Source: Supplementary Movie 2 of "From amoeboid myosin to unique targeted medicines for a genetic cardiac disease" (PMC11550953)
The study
A review in which the author recounts how basic work on the motor protein myosin, including test-tube assays with purified actin and myosin, led to biotech companies and heart drugs that act on cardiac myosin.

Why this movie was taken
It illustrates an assay developed in the author's laboratory in the 1980s to study actin and myosin outside the cell. No cells are present. Myosin molecules are attached to a glass surface as a lawn, and actin filaments labelled with rhodamine-phalloidin are placed on it in the presence of ATP. Fluorescence microscopy, single greyscale panel: the bright objects are labelled actin; the myosin is not labelled. The clock at top left runs from 00000.000 to 00009.935, read here as seconds (200 frames, about 0.05 s apart). No scale bar is given. The text does not say which myosin, whole or a fragment, or which species was used in this recording.

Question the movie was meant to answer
How do actin filaments behave on a surface coated with myosin when ATP is present?

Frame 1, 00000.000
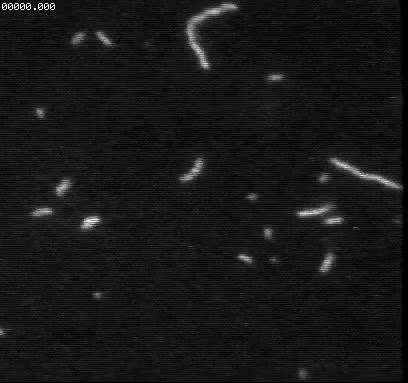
This is muscle-type force generation reduced to its minimum: myosin motors fixed to glass, actin filaments free above them, and ATP as fuel. Each myosin head, unlabelled and so invisible here, binds actin, swings its lever arm as it releases phosphate and then ADP, and lets go when a new ATP binds. Actin's subunits all point the same way, and most myosins, including those of muscle, step toward the barbed end. With the motors anchored, the filament should therefore slide with its pointed end leading, whatever the orientation of the heads beneath it. The assay asks whether these two proteins and ATP suffice for directed movement.

At time zero, about twenty actin filaments lie scattered in many orientations, from near-dots to two long ones, one of them sharply curved. Phalloidin stabilises them against depolymerisation, so growth and shrinkage should contribute little to any displacement. The longer filaments are sharp along their whole length, which suggests they are held close to the surface, probably by many heads, rather than drifting in solution. The curved one shows how flexible actin is, and may record a turning path. A single frame cannot establish sliding, and neither polarity nor ATP turnover is visible; the striped edges come from video line scanning, not filament structure.

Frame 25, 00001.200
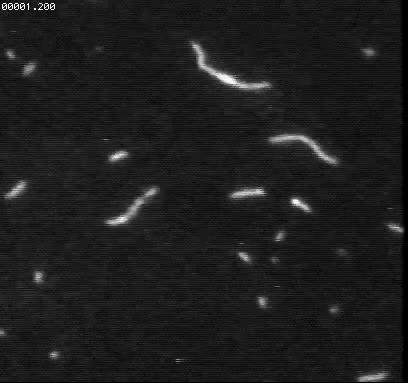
The myosin lawn is driving actin at steady, directed speed. Each moving filament slides lengthwise behind one leading end, presumably its pointed end, without reversing. The long filament that entered from the edge moves about one body length in 1.2 s, and its tail now lies about where its front began. The curved filament draws its rear through its own bend, supporting the earlier idea that the curve records a turning path: heads guide the body, while the free tip, bending thermally between captures, probably sets new directions.

Neighbours travel in opposite directions, which rules out bulk flow. A short filament runs back along the curved long one, making a bright overlap. A mid-length filament meets a short one head-on, slides through it, and reaches a second short one; the three lie end to end for a moment, which looks like growth but is passing. Short and long filaments mostly cover similar distances, as expected when motor cycling limits speed, but the short one on the curved filament covers about 30% less.

One short fragment, a nearby speck and a dot at the field's edge stay put, probably held by ATP-insensitive heads or stuck to the glass.

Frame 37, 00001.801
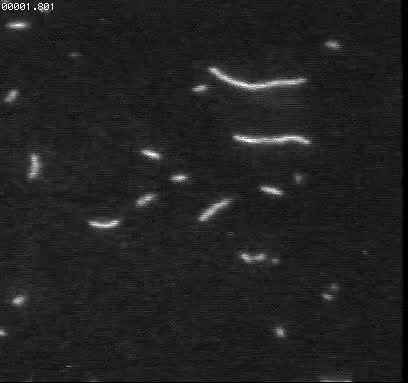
The same motors carry overlapping filaments apart in opposite directions, so the contacts are traffic rather than bonds. The bright overlap on the upper long filament runs rearward, and a short filament peels off near the tail. It is briefly faint and blurred before sharpening, probably swinging on too few heads until the lawn recaptures it. The chain of three also comes apart: the mid-length filament leaves leftward while the two short ones emerge rightward one after the other. The intermediate brightening favours overlap over severing.

The two long filaments and a mid-length one each advance by nearly equal amounts, still in different directions. Rears follow the bends their fronts laid down, so the long ones straighten as their tails clear old turns, while the mid-length filament's front turns aside and its body follows.

The stuck filament and speck still hold. A moving short filament slides in between them, making an apparent longer chain through contact, not growth.

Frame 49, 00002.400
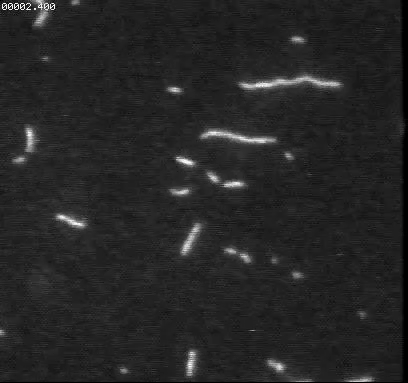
The lawn keeps feeding actin along fixed tracks because many heads hold each filament laterally while cycling: the upper long filament's tip turns slightly, and that bend stays at one spot on the glass while the body streams through it. The other long filament slides the opposite way by a similar distance, and the mid-length one straightens behind its turned tip.

The moving short filament crosses the stuck one, briefly merging into one bright spot, then emerges beyond it. The immobile filament is therefore no barrier, and since motile actin works right beside it, the hold is local, probably a few inactive heads or direct adhesion, not ATP exhaustion.

Speed is not uniform. Most filaments match the long ones, but the small fragment that peeled away, already slow before it did so, lags by about a quarter, as do a dim speck and a longer filament at the left. Too few heads may leave gaps in propulsion, but length alone does not explain it, since a longer filament lags and other short ones keep pace. A faint defocused patch hovers at the left, probably actin in solution just above the lawn.

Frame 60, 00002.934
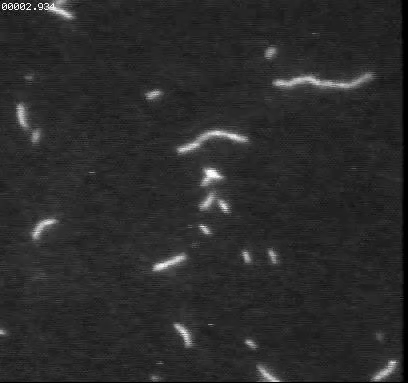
The lawn holds a filament only while enough heads are bound, and this interval shows that grip failing. Behind the tail of the second long filament, a tiny actin fragment blurs, dims and vanishes in about 0.3 s while its neighbours stay sharp. It probably diffused into solution when all its few heads were detached at once; bleaching would more likely dim it in place. The fragment that peeled away earlier still lags by about a third, consistent with sparse head contact.

Longer filaments stay attached and keep steering by their tips: several fronts swing aside, and one mid-length filament bends sharply, then straightens as its body follows.

Two short filaments merge into one bright patch, then part. Their unequal lengths favour crossing over rebound. Another pair now overlaps, unresolved.

The stuck filament pivots without travelling, suggesting a hold at one point rather than along its length. A moving filament has reached the stuck speck and overlaps it.

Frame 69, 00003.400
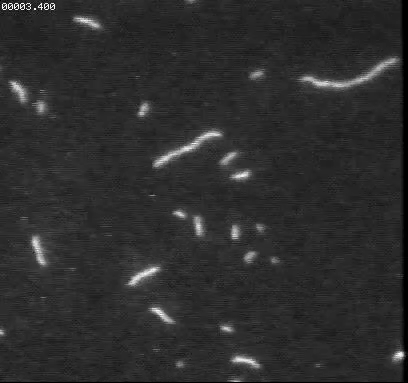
The stuck actin and the motile actin prove separable again. The moving filament that overlapped the held speck slides clear within about 0.2 s and continues at roughly the speed of the long filaments, leaving the speck behind. Severing could also split one bright object in two, but the speck was already there, so passing is likelier.

The stuck filament reverses its tilt while staying in place, strengthening the case for a single-point hold, with its free length swung by thermal motion or nearby heads.

The unresolved pair separates into two filaments, both travelling the same general way on diverging paths. Two others cross, one leaving sideways while the longer one turns away. Contact may have deflected that tip, but ordinary tip wandering fits as well.

Front and tail of the central long filament advance equally, so it translates without changing length. One short fragment still lags by about a third; most others keep pace.

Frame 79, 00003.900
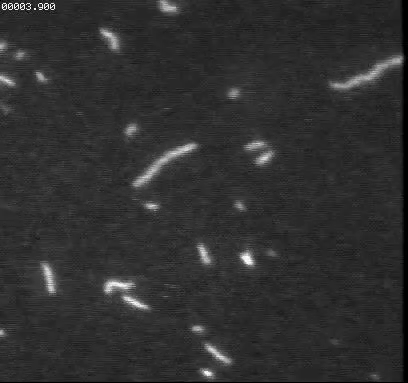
The myosin lawn keeps actin moving whatever its heading, and here a leading tip shows how it steers. The mid-length filament below the central long one turns its front sharply sideways, then down into a hook, while its tail advances about as far as other filaments. Its tip turns before touching the filament approaching from below, so contact is unnecessary; thermal bending of the free tip and recapture by new heads fit better, although uneven head spacing could contribute.

Most mobile fragments, even dim specks, now match the long filaments. The exception is the small fragment that peeled off the upper long filament: it is still about 20% slower, as it has been since the start. A lag that follows one fragment across the surface points to something about that fragment, perhaps weak head contact or an inactive head carried along, rather than to one poor patch of lawn.

Another short filament runs onto the stuck one and merges into a bright, still unresolved patch. The stuck speck holds until the last 0.1 s, then shifts and dims slightly, which could mean release or merely a swing about its anchor. Near the lower edge, two oppositely moving fragments now overlap.

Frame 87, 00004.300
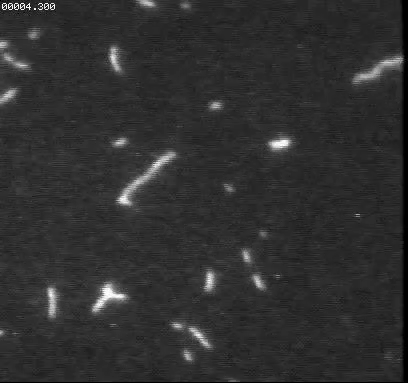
The lawn has taken over the actin speck that had stayed stuck. The speck moves steadily away from its old site at about 85% of the long filaments' speed, so the shift in the last note was release, not swinging. Probably its last holding contact, whether an inactive head or adhesion to the glass, gave way, leaving cycling heads to drive it at once.

The stuck filament remains held. The bright patch over it stretches, narrows and parts within about 0.35 s as the short filament slides out the far side, so this was another crossing.

The hooked filament and the one approaching from below now form a Y that resembles branched actin. Since both bodies keep sliding through the junction, overlap explains it better; which filament owns the third arm is unresolved. Likewise, the new hook on the central long filament is largely a short fragment running onto its leading tip. The upper long filament only appears shorter because its front has left the field.

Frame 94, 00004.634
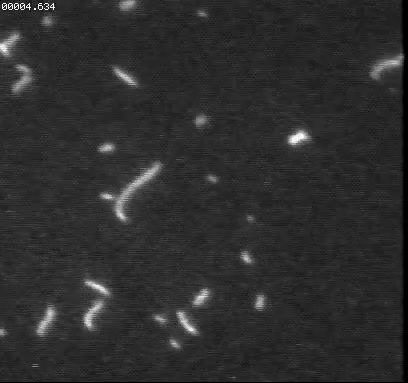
The lawn pulls both apparent branches apart, confirming them as crossings. The Y resolves into two filaments: the one that came from below leaves up and to the left, drawing the right-hand arm in behind it, so that arm was its tail. The hooked filament slides down and left, and a clear gap opens between them by the end. The short fragment likewise crosses the central long filament's tip and emerges on the other side.

That tip turns downward during the crossing, opposite to any drag from the departing fragment. Its body follows into a smooth curve as its tail advances at the usual rate, which fits tip bending and recapture by new heads, although a brief nudge remains possible.

The released speck now matches the long filament's speed, so its earlier lag was transient; one short fragment still lags by about a quarter. The originally stuck filament remains in place while the short one that crossed it moves well clear. Another short fragment rounds and blurs as it slides, possibly loosening its hold on the surface.

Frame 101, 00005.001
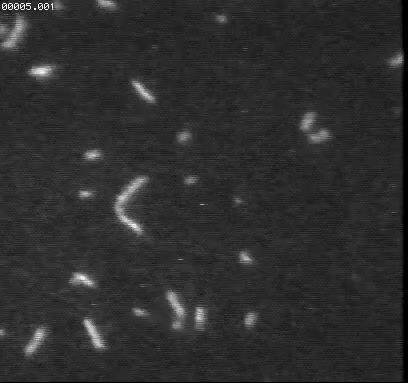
The lawn turns actin by capturing the leading tip and drawing the rest along its path. The central filament's tip veers to the right, and its body flows around a bend that stays in nearly the same place on the surface. Front and tail advance by similar amounts, so it takes a C shape without a clear change in length. Its former hooked neighbour reverses its sideways heading and straightens as its tail clears the bend, with nothing touching its tip.

The bright patch at right opens from a corner into two dimmer filaments. The loss of brightness favours overlapping filaments diverging over one being severed. At upper left, two filaments that were separate moments earlier run together at an acute angle and travel on as one compact bright patch, so its bent outline is overlap, not a hairpin. Near the lower edge, a fragment reaches another filament's tail and mimics a longer, bent filament.

The central blurred fragment sharpens intermittently and keeps pace, so the lawn still holds it. The persistently slow fragment lags by about a quarter, and the stuck filament stays put.

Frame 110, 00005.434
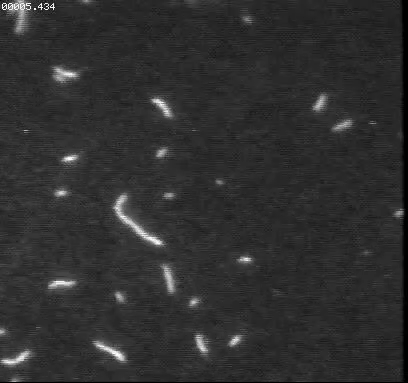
The lawn now drives nearly everything at one pace. The dot-like fragments I can follow, including the once-blurred central one, cover about as much ground as the central filament, and even the persistent laggard comes within about 10 to 15%. Its grip on the motors evidently varies. The central filament unrolls its C into a near-straight J as its tail nears the bend, which stays fixed on the surface.

Free tips keep exploring. One upper filament veers aside, then down again, within about 0.4 s, and two lower ones turn in opposite directions, all without visible contact. Their bodies follow, so tip bending and recapture remain the likeliest explanation.

The fragment that mimicked a bend at another filament's tail departs along its own path, and the pair at right separates cleanly. The upper-left patch opens into a rearward fork while travelling at full speed: the two filaments that merged there are still sliding side by side on the same heading. The stuck filament pivots again without travelling, consistent with a point hold.

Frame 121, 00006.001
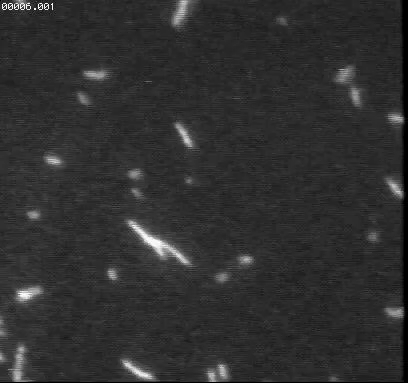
The lawn drives two filaments past each other lengthwise. The mid-length filament rising from below meets the central filament's side, but rather than crossing, its tip turns and runs rearward along it. The resulting "branch" shortens as the mid-length filament's tail is drawn in, while the central one thickens and brightens locally. Each keeps its own direction, so these contacts are not crosslinks; close neighbours probably sometimes deflect a tip, since other filaments cross freely. The central filament's front and tail advance equally, so it is not growing.

The short fragment at left that has lagged since the start slides for about 0.3 s, slows, then stops and tilts for the last 0.2 s. This is the reverse of the speck's release, probably capture by an inactive head or the glass; its long-standing lag suggests a weaker form of the same drag. Another fragment lags by about a quarter.

The two upper-left filaments part on different headings about 1 s after merging, so their shared course was temporary alignment, not a bond. The original stuck filament holds.

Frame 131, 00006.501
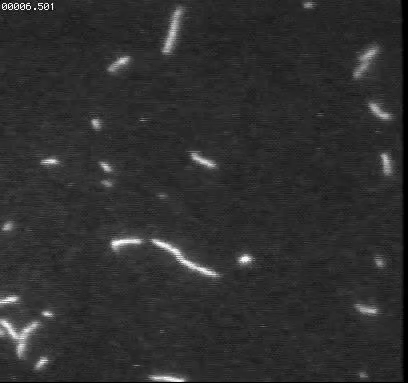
The lawn has slid two filaments fully past each other in opposite directions. The mid-length filament that was deflected along the central one runs off its tail and emerges beyond it, with a clear gap between them by the end. The central filament's tail and front advance almost equally, so the apparent single long filament midway was overlap, and no lasting crosslink formed. A short fragment then reaches the leaving filament's tip, mimicking a hook.

Similar traffic continues at left: the bright patch opens into two filaments going separate ways, while two others meet below in a Y that resembles a branch but is probably contact, still unresolved.

Even the small fragments I can follow keep within about 15% of the central filament's pace, so the last laggard's slowness did not persist as a general pattern. The newly stopped fragment barely travels but changes tilt, supporting capture near one point. The original stuck filament also holds as another short fragment runs onto it, merging into a bright spot.

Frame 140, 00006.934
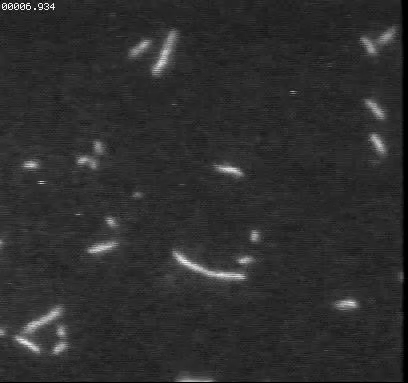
The lawn resolves the lower-left Y into two filaments sliding through each other. The stem was the tail of the filament heading up and right, which emerges as long as stem plus arm; the other heads down and right. This confirms contact, not branching. A small fragment briefly caps the rising filament's tip, mimicking elongation, then departs on its own course. The hook on the leaving mid-length filament was likewise a fragment crossing it.

The short filament over the original stuck one slides clear, leaving that one in place. The captured fragment at left is moving again after a hold of about 0.7 s, at its old pace of roughly three quarters of its neighbours'. Other motility assays also show sudden stops and slower spells (PMC6445948), and inactive heads that ignore ATP obstruct sliding (PMC6494787), so a weak drag that occasionally locks is plausible. Conversely, one filament at right shifts only about a fifth as far as the central filament while straightening, perhaps newly held.

The central filament's front and tail advance nearly equally as it smooths from an S into an arc, and most others keep pace.

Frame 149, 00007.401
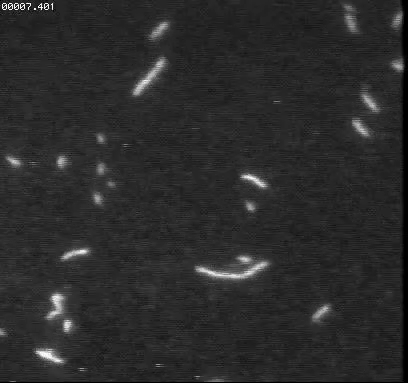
The lawn is now winding one filament back on itself. In the filament rising at lower left, the tail advances at normal speed while the tip turns upward, then curls over to the left, so the front gains little ground for about 0.3 s. The body folds into a hook with a bright knot at its head. Most simply, a free tip is being recaptured on ever-turning headings; a tip briefly held by an inactive head or the glass, with flexible actin buckling behind it, could look similar. Its total brightness hardly changes and no fragment appears, so true shortening is unlikely.

Elsewhere, two pairs of opposing fragments each fuse into a bright dot and part within about 0.3 s, best read as crossings. One then runs onto the lower filament, making an unresolved overlap.

The central filament's tip curves up around the original stuck filament without dislodging it. The slow filament at right still covers only about a third of the central one's distance, which fits a local hold. The leftmost fragment, the one that stalled and restarted, is again about a third slower than most.

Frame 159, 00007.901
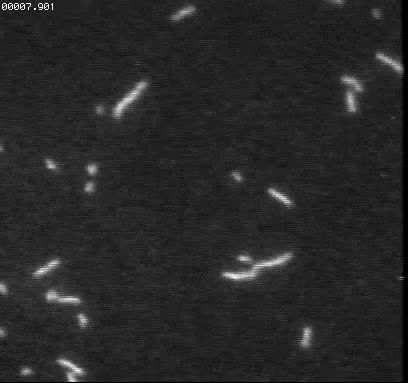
The lawn has drawn one filament through a tight loop. The hook at lower left closes into a compact bright knot, then actin emerges rightward as a straight arm while the old tail is drawn in and the knot stays near the same place. The tip was curling leftward before the knot closed, so it probably went on down and under its own body; the crossing itself is not resolved. The new heading differs little from the one it had before curling, so this is a loop and not a reversal. No fragment is left behind, which favours a free tip curling and being recaptured over severing, though a brief hold remains possible. A small fragment at left also rounds a tight arc, so its short net displacement understates its sliding.

The central filament streams through a kink fixed beside the stuck filament, which holds; front and tail advance about equally. The filaments I can follow at right now move at or near its pace, so the drag there was transient.

The lower overlap parts into a leftward fragment and a rightward filament. Three left fragments fuse, but only two emerge; the faint third may be hidden or detached.

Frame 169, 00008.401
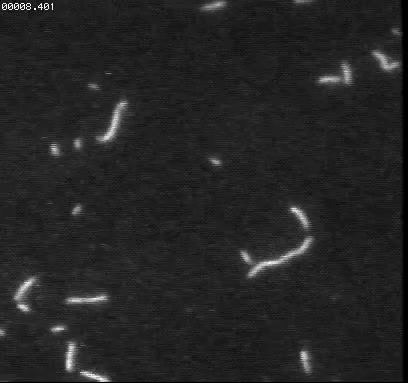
The lawn reels the rest of the looped filament through at lower left. The knot unfolds within about 0.35 s and the filament slides away straight, as long as it was before it curled and with no piece left behind, supporting tip recapture over severing. The left fragment reported as hidden or detached was hidden: it separates from a brighter fragment, then reaches the upper-left filament's tip, where the new hook may be partly this contact.

Most filaments and fragments travel similar path lengths. The leftmost fragment finishes its arc and heads up again, so it too has gone round a small loop, and its small net displacement is turning rather than drag. At right, two filaments cross almost perpendicularly, and near the lower edge a V opens into two, again without lasting bonds.

The central filament slides on through its kink, front and tail advancing about equally. The stuck filament tilts more steeply without travelling, probably swung by thermal motion or its passing neighbour. At the right edge, one filament's inner end stays put while its body bends into a V, suggesting a local hold, although overlap with another filament remains possible.

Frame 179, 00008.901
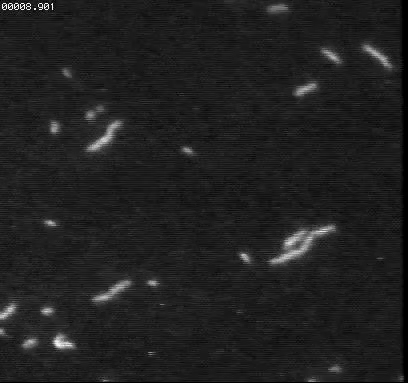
The lawn again turns one filament back along another. The mid-length filament meets the central one near its front, then its tip swings rearward and it slides alongside while its tail is drawn in. The central filament's front and tail advance equally, so contact redirects the neighbour without tying the two together.

The hold at the right edge now looks real: that filament's inner end barely moves until the last 0.1 s, then advances at about normal pace as the V straightens. Rear heads probably pushed slack into it until the front was released.

A small fragment appears suddenly near the lower-left filament's tip and stays nearly in place, probably actin landing from solution, the reverse of the earlier loss. Nearby, another tip turns left, then curls upward as its tail keeps coming, making a bright corner by self-overlap or buckling.

The upper-left hook was partly contact, since a small fragment emerges beside that filament. The original stuck filament holds.

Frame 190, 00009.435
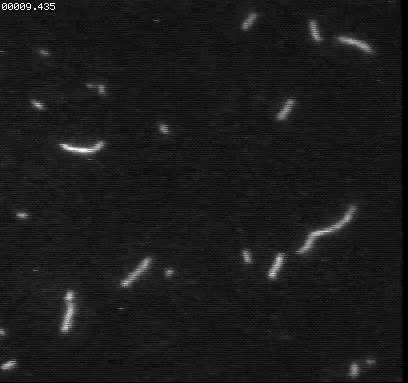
The lawn completes another antiparallel pass: the deflected mid-length filament runs off the central filament's tail, briefly forming a V, then leaves a clear gap. The central filament's front and tail again advance about equally, so no crosslink formed.

At the right edge, a filament gives the most direct hint yet of tip steering. Its leading part blurs for about 0.15 s while the rear stays sharper and keeps sliding, then sharpens on a new heading. Probably the front lost its heads, fluctuated, and was recaptured.

At lower left, the bright corner unfolds into an upright filament with no piece left behind, favouring a turned tip over severing. It closes up behind a small fragment heading the same way, mimicking one beaded filament.

The newly appeared fragment, nearly stationary before, now slides at roughly 60% of the central filament's pace, supporting landing and capture by cycling heads, still with sparse contact. The original stuck filament only pivots.

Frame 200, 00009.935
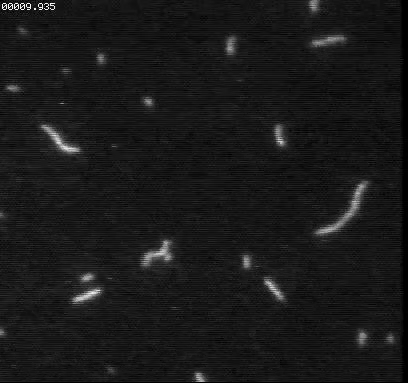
The lawn keeps nearly all the actin sliding to the last frame, with steering still at the free tips. The central filament's tail clears the kink it has followed, and its front and tail advance about equally. The mid-length filament it deflected swings its tip sideways without visible contact, and its body follows.

At lower left the bead and filament diverge, confirming two objects. The mid-length filament just above them turns aside before meeting the small fragment, probably the one that landed recently and still moving at about half speed. The filament's tip then bends upward. The resulting Y is probably tip plus fragment, but the movie ends before they part.

The dot at the left edge stays put, as it has since the first frame. The original stuck filament shifts less than half its length in the final 0.1 s, either a swing or the start of release.

So actin on this lawn slides in directed, filament-specific ways that need no external flow. That fits myosin and ATP as the only drive, given what was put in the chamber, although no ATP-free or myosin-free control is shown here; without a scale bar, absolute speed cannot be given.

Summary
Surface-bound myosin heads, fuelled by ATP, pull on polar actin filaments. Because the heads are anchored, each filament slides lengthwise behind one end, presumably its pointed end. Sliding is under way from the first frames and continues to 9.9 s. The central long filament covers about 0.7 of its length per second, with front and tail advancing about equally, so it moves without growing.

Free tips choose new headings and bodies follow the same track, as in the turns at 3.9 to 5.4 s. Apparent branches and fusions resolve into crossings (Y at 4.3, parted by 4.6 s). One filament curls into a knot at 7.4 s, probably a tight loop, and slides away straight by 8.4 s at its original length.

Attachment varies locally. A fragment vanishes before 2.9 s, a stuck speck starts moving near 3.9 s, and another fragment appears near 8.7 s, probably landing. One filament stays held almost throughout, as does a dot at the field's edge. Most fragments match the long filaments' pace. One does not: it runs at roughly three quarters of that pace for most of 8 s, stalls from about 5.7 to 6.4 s, then resumes slowly.

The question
On this surface with ATP, actin filaments slide along their own length in one direction each, turn at their leading tips and pass through one another. The movie answers this clearly. The frames from 0 to 3.4 s show the central filament travelling more than two body lengths while the other long filament goes the opposite way, which excludes bulk flow. The parted crossings at 4.6 and 6.5 s exclude lasting links.

It answers only partly why they move: there is no ATP-free or myosin-free control, polarity is unmarked, and absolute speed needs a scale. That actin, myosin and ATP suffice rests on the described composition as well as the images.

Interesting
First, tips turn without visible contact, and one leading part blurs before resharpening on a new heading (by 9.4 s). This could mean thermal bending of an unbound tip followed by recapture. I am fairly confident. In theory, if each new head freezes the tip where it binds, paths should wander about as much as the filament itself bends (PMC8866476). Comparing path and filament flexibility at several head densities would test it.

Second, the held filament pivots without travelling while others slide over it, the speck let go and soon reached full speed, and the slow fragment kept its lag wherever it went. Inactive heads or glass adhesion could explain the holds; the moving lag suggests a property of that fragment, such as weak head contact or an inactive head carried with it. The point hold is likely; its cause is unknown. Removing or blocking ATP-insensitive heads beforehand, which raises the motile fraction in other assays (PMC6494787), or changing the surface blocking, would separate these.

Third, a mid-length filament twice turned rearward along the central filament (by 6.0 and 8.9 s), and two filaments that met at an acute angle near 4.7 s ran side by side for about 1 s, although most encounters were simple crossings. Side contact may sometimes align neighbours; in other dilute actin assays paired encounters align only weakly, and only at acute angles (PMC5489493). I hold this loosely, given three cases. Measuring turning angles against incoming angles at several actin densities, compared with isolated filaments, would test it.

